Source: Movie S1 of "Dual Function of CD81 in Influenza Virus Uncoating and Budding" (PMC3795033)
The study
The authors deplete or label CD81, a tetraspanin membrane protein, in human A549 lung carcinoma cells and test which steps of influenza virus infection involve it.

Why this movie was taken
It is one of the single-virus tracking recordings in living cells. The cells express CD81-mEmerald (green); CD81 is found on both plasma and endosomal membranes. Influenza X-31 particles carry the lipid dye DiD (red), loaded so densely that it quenches itself; if the viral envelope merges with a cell membrane, the dye spreads out and its signal rises. Virus was added on the microscope at 37°C and imaging began immediately. Single-panel live confocal view, both colours overlaid; overlap looks yellow. The white circle marks the tracked particle. Images were collected every 0.5 s; playback is stated as seven times faster than acquisition. No clock or scale bar is visible in the frames supplied, and the file repeats frames, so exact times are unsure.

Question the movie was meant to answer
How does the marked particle move, how does its position relate to the CD81 signal, and does its DiD brightness change, and if so when and where?

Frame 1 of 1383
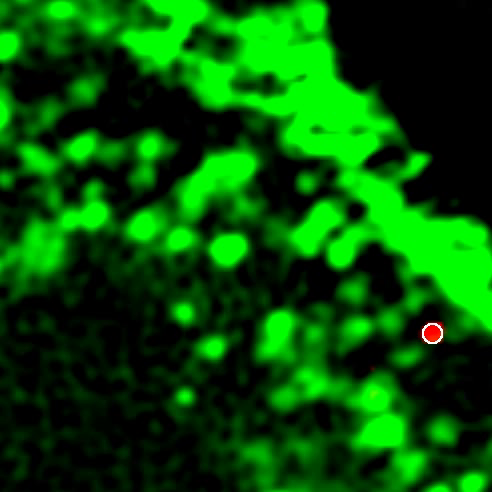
The movie shows the edge of a living A549 cell that an influenza particle has to enter. CD81-mEmerald labels the plasma membrane, here a thick, ragged and probably folded or ruffled border against the cell-free space, and many separate bodies in the cytoplasm, most likely endosomes, some clustered or touching. A dim region deeper in the cell has few of them and may include the nucleus.

From other work, influenza haemagglutinin binds sialic acid on the cell surface, the cell takes the virus up by endocytosis, and motors carry the endosome inward as it acidifies. At low pH haemagglutinin refolds and merges the viral envelope with the endosomal membrane. DiD, crowded and self-quenched in the envelope, would then dilute and brighten, so the movie can test whether this happens in a CD81-bearing compartment.

At the start, the marked particle lies just inside the border, in a gap between CD81-positive structures and without clear overlap. It may still be on the cell surface above or below this plane, or already in a vesicle with little CD81. Its DiD is readily visible, but quenching is incomplete, so this is a baseline, not evidence of fusion. A much fainter DiD trace overlaps a CD81 body deeper in the cell.

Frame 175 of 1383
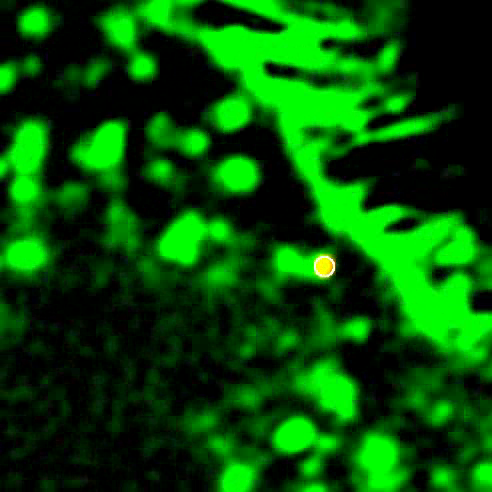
The marked virus has probably been taken up and is now associated with a CD81-bearing endosome. It first shifts along and inward to overlap a CD81 body, then makes a fast run of more than three marker widths along the cell periphery, and later wanders back and forth over short distances. This uneven, reversing path suggests motor-driven endosome transport with pauses rather than steady inward delivery, although motors are not labelled. Overlap with CD81 comes and goes before the particle joins a CD81 structure, which it overlaps throughout the last part of the interval.

Its DiD fades and recovers more than once, probably as it leaves and re-enters focus. The current signal does not exceed its early level, so fusion is not shown. A second DiD particle lingers at the inner border, then is lost as the whole scene changes at the last moment.

The cell edge slowly draws inward, carrying that border particle with it, and thin CD81-positive projections appear: retraction fibres or filopodia. Two abrupt changes of the whole border are too fast for retraction and probably mark a refocus or missing time.

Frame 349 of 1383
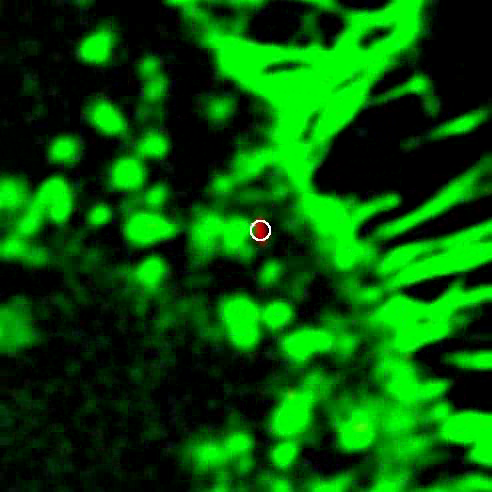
The virus has moved a little deeper but remains in the peripheral cytoplasm, and its link with CD81 loosens. It stays with a CD81 body at first, makes most of its inward shift as its DiD dims, then reappears in a gap between CD81 bodies, overlaps CD81 again, and finally sits beside a pair of bodies without clear overlap. The virus may ride in a CD81-poor vesicle that repeatedly touches CD81-rich endosomes, or in one whose patchy CD81 drifts out of the plane. DiD fades, recovers and is dim again, so there is no lasting dequenching and no evidence of fusion.

A second DiD particle reappears at the inner border, close to where one lingered before, together with another deeper in the cell. Both arrive with an abrupt change of the whole scene and fade with the next one, so they are more likely stationary viruses brought into focus than newly bound ones.

Further abrupt changes late in the interval replace the border with long CD81-positive fibres while the virus's DiD almost vanishes. A cell edge cannot retract that fast, so the focal plane has probably shifted.

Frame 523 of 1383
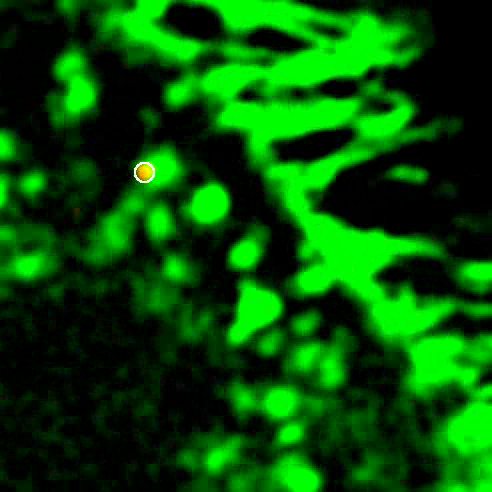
The virus ends well inside its starting point, but travels by runs and reversals rather than steadily. After the scene changes early on it wanders, drifts inward, turns back toward the border by nearly one marker width, then makes a longer inward run of almost three widths that takes up the last part of the interval. The nearby border also shifts inward, by about one marker width, so edge retraction explains only part of this. The virus probably sits in an endosome carried along microtubules by dynein, with pauses and brief reversals, though no motor is labelled.

CD81 overlap is strong only early and in short episodes; for most of the interval it is weak, little more than in the surrounding cytoplasm, before the virus ends against the edge of a bright CD81 body. This suggests passing contacts or a carrier with little CD81, and does not establish a CD81-bearing endosome.

DiD stays strong, drops sharply midway during another scene change, then recovers, so lasting dequenching is not shown.

The long edge fibres vanish early as a compact border returns, which supports a focus change over retraction.

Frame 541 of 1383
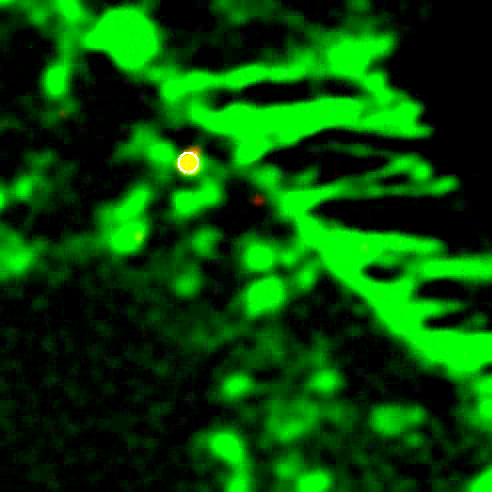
The virus reverses direction: its carrier leaves the CD81 body it had touched and heads about two and a half marker widths back toward the cell edge, with a longer step midway. The border barely moves meanwhile, so this is real transport within the cell, probably an endosome switching from dynein to kinesin. The contact at the end of the last interval was therefore only transient.

The virus crosses diffuse CD81 signal, then settles against a large, round CD81-positive endosome, where overlap increases. Its DiD patch widens slightly there, but its core is already at the display ceiling and the patch stays smaller than it was soon after tracking began, so this is not evidence of dequenching.

At the last moment the spot strongly overlaps CD81 and is a little broader. However, the surrounding endosomes and border rearrange abruptly and other faint DiD particles appear, so a focus change explains this better than fusion.

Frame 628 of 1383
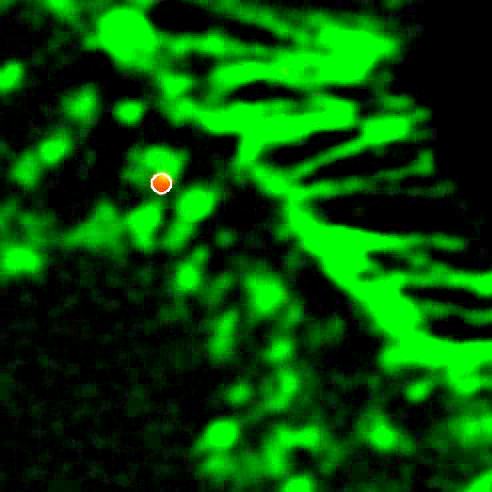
The virus briefly drops out of focus, then its DiD stays strong while its carrier drifts. Early on, its signal vanishes as the border changes layout, and two unmarked DiD particles, one at the inner border and one deeper in the cell, become bright instead. Within a few frames the layout and the tracked virus return, and the deeper particle is lost while the border one fades to an intermittent trace. Two depths in the cell, viewed in turn, explain this exchange.

After that the virus's DiD core remains at the display ceiling, but its patch stays compact and no larger than at the start of tracking. Steady brightness here therefore means steady focus; it does not indicate early dequenching.

CD81 overlap varies from strong to weak but is rarely lost, and ends weak at the edge of a larger body. The virus may now ride in a vesicle with modest CD81, or keep touching CD81-rich endosomes without merging with them.

The carrier reverses again, drifting inward away from a nearly stable border in uneven steps before slipping slightly back, which fits bidirectional motor transport.

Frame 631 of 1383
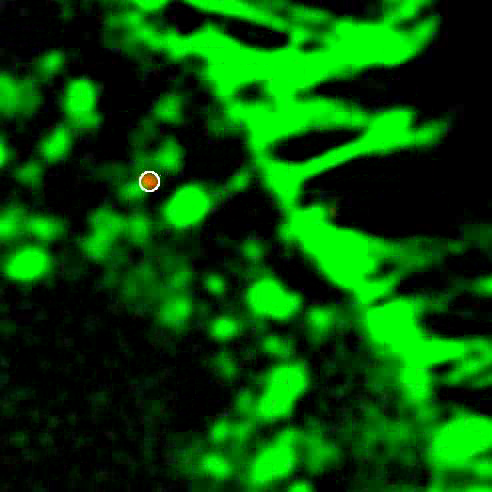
The virus stays near the same CD81-bearing endosomes, but its DiD is now clearly dimmer. If dye had been released by fusion it should not return to the crowded viral envelope, so this change gives no support to fusion. Loss of focus is the likeliest cause; bleaching, or dye diluting so far that it fades, would also lower the signal, but no spread into a neighbouring membrane is visible.

The change is abrupt: within about two frames, CD81 bodies and much of the ruffled border rearrange together, too widely for endosome transport alone. A focal shift or a gap in the recording is likelier. The spot's small inward displacement, less than its own marker's width or so, therefore cannot be read as a motor step.

The virus now lies between weak CD81 bodies, with partial overlap on one side, while a large round endosome nearby has become brighter but remains separate. This fits a small carrier with modest CD81, or simple contact. A faint DiD trace also appears just outside the border, possibly another bound virus.

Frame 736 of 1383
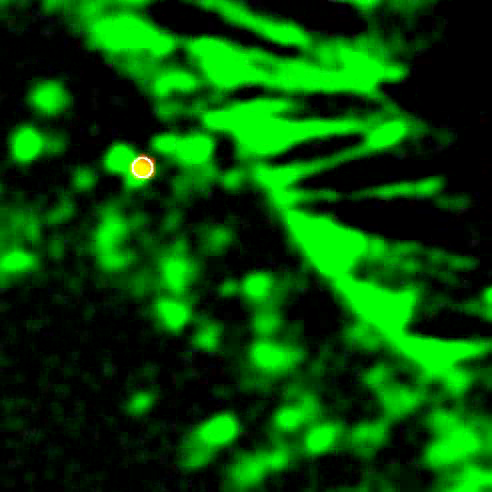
The virus lingers in one neighbourhood while CD81-rich endosomes come and go around it, ending less than one marker width from its start. It first joins the tip of an elongated CD81 structure with strong overlap. By the next two sampled moments it sits alone, strongly DiD-positive but with almost no CD81. It then meets the tip of another CD81 body with partial overlap. Because DiD stays readily visible while CD81 is missing, focus loss poorly explains the gap, which weakens the earlier case for a steadily CD81-bearing carrier. A CD81-poor vesicle making repeated contacts fits better, although CD81 exchange is possible.

At the last moment DiD rises sharply, spilling beyond the marker, with strong overlap against a CD81 endosome. This is what dequenching there would look like, but neighbouring endosomes and edge fibres rearrange at the same time, so a focal shift or time gap could produce it. DiD has also dipped and recovered within this interval. Fusion remains a candidate until the rise proves lasting.

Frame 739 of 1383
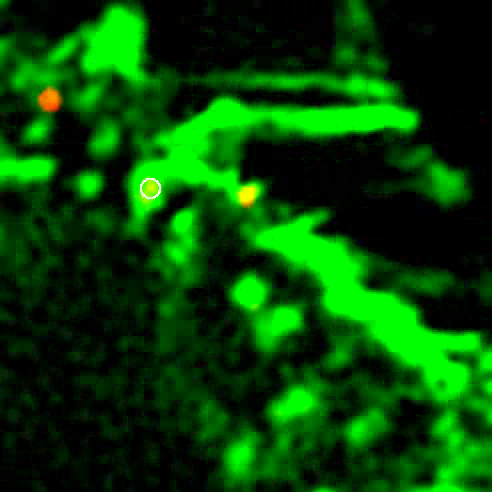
The view has most likely jumped to another depth in the cell, and the marked virus's DiD is now weak, so the sharp rise in the last note did not last and does not support fusion there. The virus now overlaps a broad CD81-rich membrane continuous in this view with the cell border, with only a faint DiD trace beyond its marker. Dye diluting into that membrane could look like this, but focus loss is likelier, and strong CD81 signal may mask weak DiD in the overlay.

Two unmarked DiD particles appear brightly, one among CD81 bodies with little overlap and one touching CD81 membrane at the border. They lie almost where a similar pair became bright when the tracked virus vanished about 190 frames ago, under a similar border layout. The same two nearly stationary viruses have probably come back into focus as the tracked one left it.

The edge fibres, border and endosomes are replaced together within three frames, much too fast for membrane remodelling. The roughly one-marker-width displacement is therefore not evidence of motor transport, and even the particle's identity across this jump is uncertain.

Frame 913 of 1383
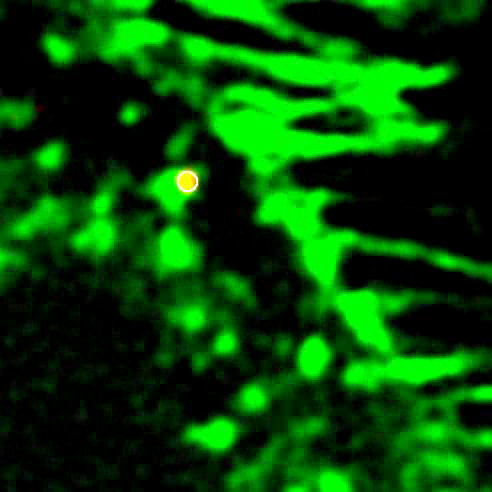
The virus now looks settled in a CD81-bearing endosome rather than merely touching one. Early on, the CD81 membrane around it separates from the border, so its apparent continuity with the border was probably just overlap. The virus then stays with a CD81 body that changes shape, lying at one end, then the other, then the outer edge, and overlaps CD81 strongly in every tracked frame. This persistent association weakens the earlier preference for a CD81-poor vesicle making brief contacts.

The carrier later moves about two marker widths toward the border, which barely shifts, then slips back by about one and moves out again. This is real two-way transport within the cell, probably by kinesin and an opposing motor.

DiD is weak, recovers, then fades to a faint smear inside a CD81 cluster and loses its marker for a time before becoming strong again. As the view gradually returns to its earlier depth, the deeper unmarked particle disappears and the border one dwindles to a trace, so refocusing explains the recovery. Once strong, the patch widens only briefly and ends compact, no larger than in earlier intervals, so there is no lasting sign of fusion.

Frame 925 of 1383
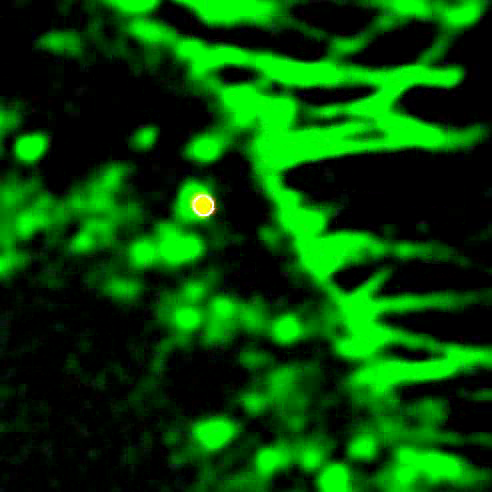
The virus remains with its CD81-bearing endosome as that compartment contacts a neighbour, supporting the earlier view that it is settled there. The carrier slides mainly parallel to the border, then slips slightly back, ending just over one marker width from its start. As it moves, its CD81 body extends toward the adjacent endosome, joins it in one elongated outline, and is separate again at the last moment, with the virus on the side facing the border. This probably reflects brief docking or kiss-and-run contact, though simple overlap would look the same. The wider border and endosome rearrangement at the end makes that separation less certain.

DiD stays strong throughout, but its patch stays compact and the same size, so nothing new suggests dequenching. A fainter particle appears between the carrier and border, without CD81 overlap, then vanishes as the scene changes. It lies where an unmarked virus was seen near the border before, so it is probably that one passing near focus, and its faintness says nothing about whether the tracked virus has fused.

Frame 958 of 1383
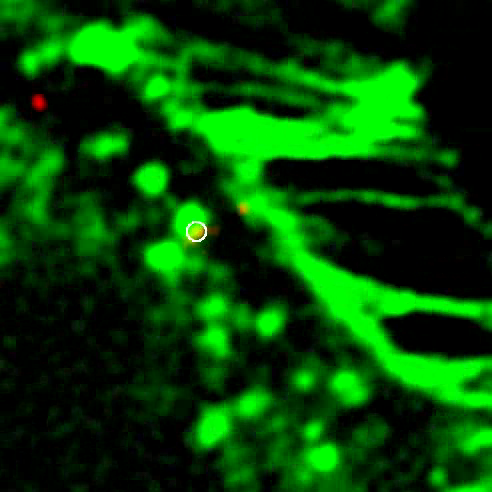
The virus's CD81-bearing endosome appears to divide, or to let go of a partner. After abrupt scene changes early in the interval, and with the border then nearly still, its CD81 membrane elongates and separates into a round body that stays behind and another carrying the virus. Together these travel nearly two marker widths along the border in one short step, then slip slightly back. The virus stays attached throughout, so the earlier idea of residence in this compartment holds, although two touching endosomes pulling apart would look the same.

DiD stays strong through the stretching and spills slightly beyond the marker toward the border, then drops sharply by the last moment, leaving a faint smear. Two unmarked DiD particles have meanwhile returned to view, and the deeper one is at its brightest while the tracked virus is dim. The same exchange occurred earlier when the focal plane changed, so a drift of focus fits best. Dye dilution into the endosome after fusion, or bleaching, would also lower the signal but is not needed to explain it.

One unmarked particle lingers at the border, probably a virus at or just beneath the plasma membrane.

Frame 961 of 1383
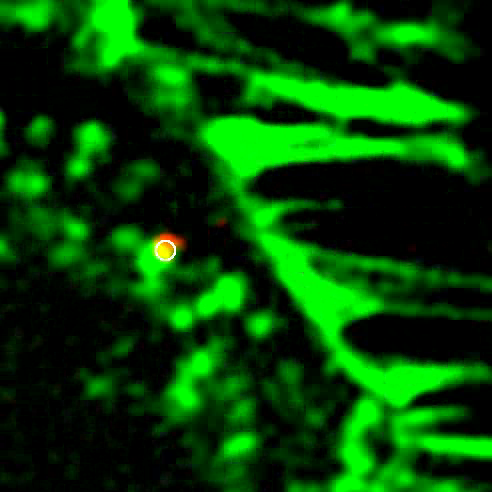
The virus's DiD is strong again, so the drop in the previous note was not lasting loss of dye by bleaching or dilution after fusion; the virus had more likely slipped out of focus. Recovery alone does not show new dequenching either, because the border, its projections and most endosomes are replaced within these three frames. That is too fast for membrane remodelling, so a time gap or focal shift is likely, and the inward displacement of nearly two marker widths cannot be read as motor transport.

If this is the same particle, it still lies at the border-facing edge of a CD81-bearing body, consistent with residence in that endosome. DiD spills past the marker, and past most of the CD81 signal, toward the border. This could be dye in a CD81-poor part of the compartment, a second particle alongside, or movement between the two colour exposures.

The deeper unmarked particle has vanished, while only a faint trace remains just inside the border.

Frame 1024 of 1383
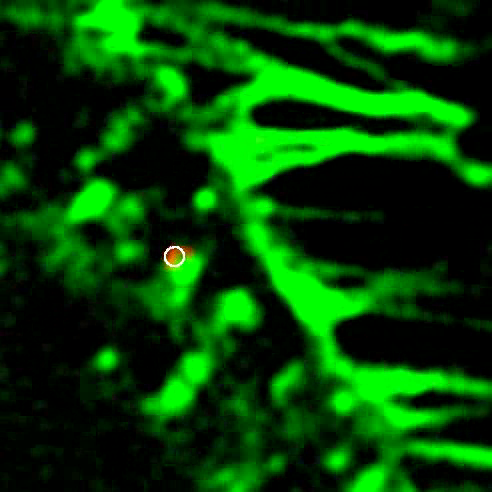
The virus stays tethered, probably inside a slowly shuttling, CD81-bearing endosome, and ends about half a marker width from where it began. It moves away by about one and a half marker widths and drifts back while the border scarcely shifts, which fits a tug-of-war carrier rather than directed delivery. CD81 overlap is strong at first, weakens as the neighbouring membrane fades, then returns as an elongated, wedge-shaped CD81 body with the virus at its tip. This could be a changing compartment, patchy CD81 or renewed contact with a neighbour, so residence in one endosome remains likely but unproven.

DiD falls, brightens, dips and brightens again on the wedge, then dims, so there is still no lasting dequenching. The spill beyond the marker recurs with little net movement, making an exposure delay a weaker explanation. Dye spread within the compartment or a second adjacent particle fits better; neither alone proves fusion. The faint trace inside the border vanishes early.

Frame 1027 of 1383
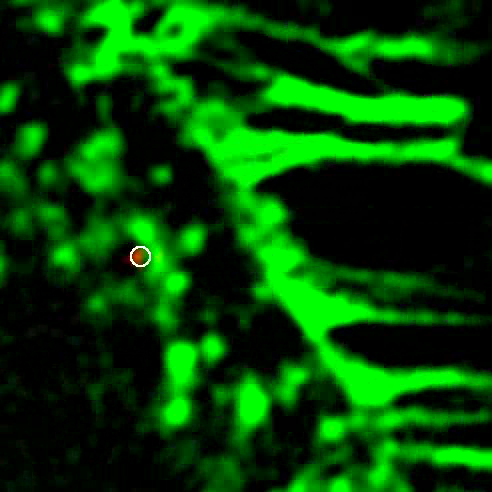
The virus now lies deeper in the cell, probably because its carrier kept travelling during a gap in the recording. It sits about one and a half marker widths further in, and its distance from the border has widened, so edge retraction does not explain the shift. The endosomes rearrange within two frames, too fast for transport, yet the main border projections keep their layout. That favours missing time over a large focal jump here, but speed and path, and so any dynein-driven run, cannot be read.

The wedge-shaped CD81 body is no longer recognisable. If this is the same particle, it lies in a CD81-poor pocket beside a curved chain of CD81 bodies, overlapping only on its border-facing side, which weakens the case for stable residence in one endosome.

DiD is no brighter, and the earlier spill toward the border has largely gone. A faint fleck on the adjacent CD81 membrane could be transferred dye or a second particle, but it is too weak to show fusion.

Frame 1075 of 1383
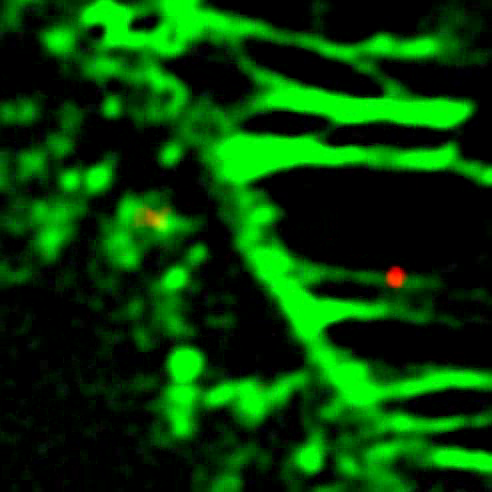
The tracked virus loses its compact form: its DiD dims almost to background, then breaks into two or three weak flecks among a cluster of CD81-bearing endosomes. The marker also disappears, so none of these flecks can be firmly assigned to the original particle. The cluster gathers around the flecks, which flicker and sometimes overlap CD81 strongly, and finally a patch nearly two marker widths long appears across the CD81 bodies. This could be envelope dye that has spread through endosomal membrane after fusion and been shared among neighbours. However, no dequenching burst precedes it, and one or more particles moving through focus would look similar.

Meanwhile, a new virus or clump lands on the cell. Its DiD first appears in the cell-free space between projections, is seen as separate flecks along a thin CD81-positive projection within a few frames, then becomes compact and stays fixed there. Its initial jumps and sudden arrest fit a particle diffusing in the medium and being caught by the projection. It is unlikely to have met acidic pH, so strong DiD alone is poor evidence of fusion. In other work, viruses bound to filopodia can travel along them to the cell body (PMC4785137), but this one stays put here.

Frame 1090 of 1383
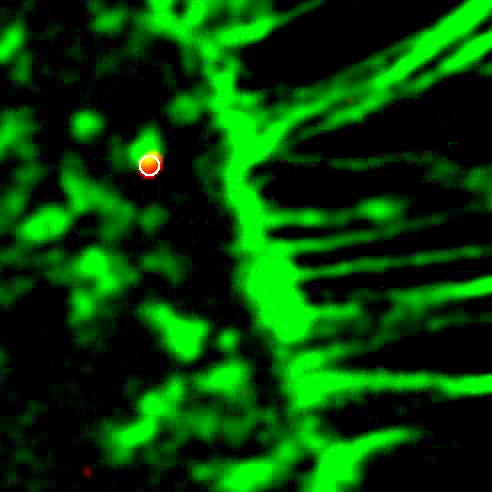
The marked virus is still a compact particle at a CD81-bearing endosome, so the last note's idea that its dye had broken up and spread among endosomes now looks wrong. The weak fleck first sits between a small CD81 body nearer the border and a larger cluster deeper in. When DiD becomes strong three frames later, the virus lies in nearly the same place between similar bodies, and its signal extends into the border-facing one.

The DiD changes follow reversible jumps of the whole scene. The earlier border layout returns once: the tracked virus is then dim and the particle on the outer projection reappears, whereas that particle is absent whenever the virus is bright. Two particles at different depths, with focus alternating, would explain this, as would frames out of time order. Neither supports fusion.

The virus ends about two marker widths nearer the border, against another CD81 body. Nearly all of that shift occurs across a jump, so it is not clear evidence of kinesin-driven transport.

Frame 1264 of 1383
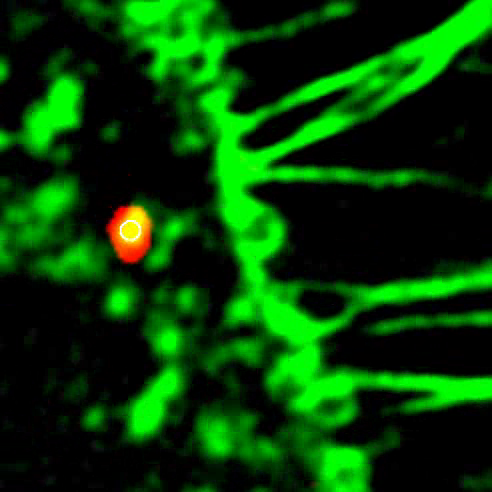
The virus has most likely merged its envelope lipid with the membrane of a CD81-bearing endosome. Its carrier first shuttles inward and back toward the border, by more than one marker width each way, overlapping CD81 in every frame, so transport fits one endosome pulled by opposing motors. After it has moved inward again, a separate round CD81 body comes into contact with the carrier, so that CD81 wraps one side of the virus. Almost at once DiD surges, with less than one marker width of movement: the patch grows about three and a half fold within some 12 frames, roughly 3 s if each image fills two frames, and soon reaches about four fold. It persists as the carrier moves more than two marker widths, mainly along the border.

This is the clearest dequenching yet: border and projections keep their layout and stay sharp, so a focus jump explains it poorly, although a second particle joining with the round body remains possible. Endosomal acid probably refolded haemagglutinin, letting crowded dye dilute into the endosome. Such a strong rise implies much dye was still quenched, so earlier brightenings were probably not fusion. The patch's breadth partly reflects signal saturation. Lipid mixing can stop at hemifusion (PMC3974867), so this does not show genome release.

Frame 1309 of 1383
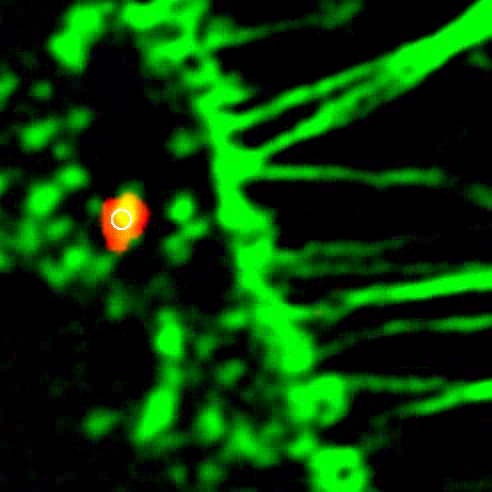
The virus now behaves as expected after lipid mixing: its DiD stays intense and broad at every sampled moment, so the surge in the last note has lasted where earlier rises reversed. The border and main projections keep their layout while nearby endosomes rearrange gradually, so a focus jump is an unlikely cause. Fusion in this endosome is therefore better supported, although a second particle in the same compartment is still possible.

The carrier mostly lingers, ending less than one marker width deeper in the cell, probably paused or held between opposing motors. CD81 accompanies the patch throughout, but at the end is concentrated on one side, suggesting an uneven endosomal membrane or a CD81 body pressed against it. Neighbouring endosomes acquire no clear DiD, so the dye appears confined to this compartment.

Deeper in the cell, a large CD81 body gives way to smaller ones, perhaps endosomes separating. New thin projections appear along the border, probably filopodia or retraction fibres.

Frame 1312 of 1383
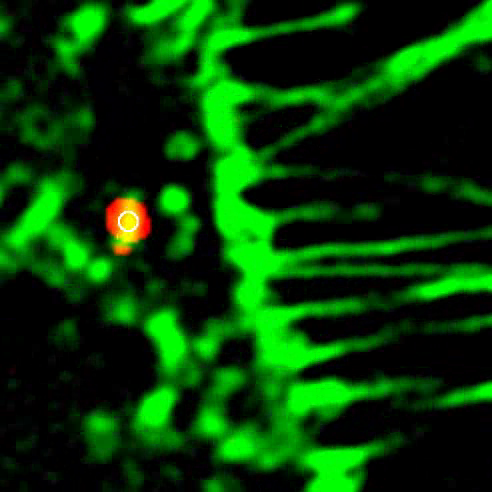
The virus's envelope dye stays intense in its CD81-bearing compartment, even though the surrounding scene jumps, whereas at several earlier jumps its DiD dimmed or recovered. This adds modest support for lasting dequenching after fusion, although near-saturated DiD would hide small losses.

The compartment itself may be changing shape. CD81 overlap is now central rather than one-sided, and the DiD patch is rounder, with its lower tip nearly set apart as a small fleck beyond a narrow CD81-positive gap. This could be a bud or tubule carrying dye-bearing membrane, or a second particle in or beside the endosome. Neighbouring endosomes still show no clear DiD.

The carrier shifts only about a third of a marker width toward the border, so no motor run is evident. Deeper endosomes regroup and several thin projections fade or appear, while the main border and nearby round endosomes remain recognisable. That is too fast for ordinary remodelling; a short time gap or slight focal shift is likelier.

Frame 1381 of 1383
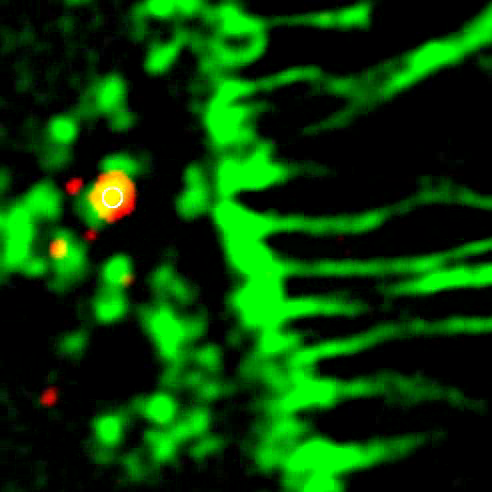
The dye-loaded endosome now remodels and appears to shed membrane, as expected if the viral envelope lipid has merged into it. DiD stays intense in every frame while the border keeps its layout, further supporting lipid mixing, although saturation hides smaller changes. Small dye-bearing knobs and flecks repeatedly appear at the compartment's edge. One sequence can be followed: a point grows inward, stretches into a short tubule, and by the next sampled frame a separate fleck sits where its tip was. This looks like tubulation and fission; two clustered viruses, or a neighbouring endosome pulling away, could mimic it. The compartment then stretches into a lobed shape and rounds up, with flecks beside it.

Some flecks lie on nearby CD81 bodies, so the earlier idea that dye is confined to one compartment is weakened. Other flecks appear away from the patch without a visible link, and a CD81-free one deeper in the cell may be a separate virus.

CD81 covers the patch unevenly but ends over most of it. The carrier moves almost one and a half marker widths, mainly along the border and slightly inward, without a sustained run toward the cell centre. Genome release remains untested.

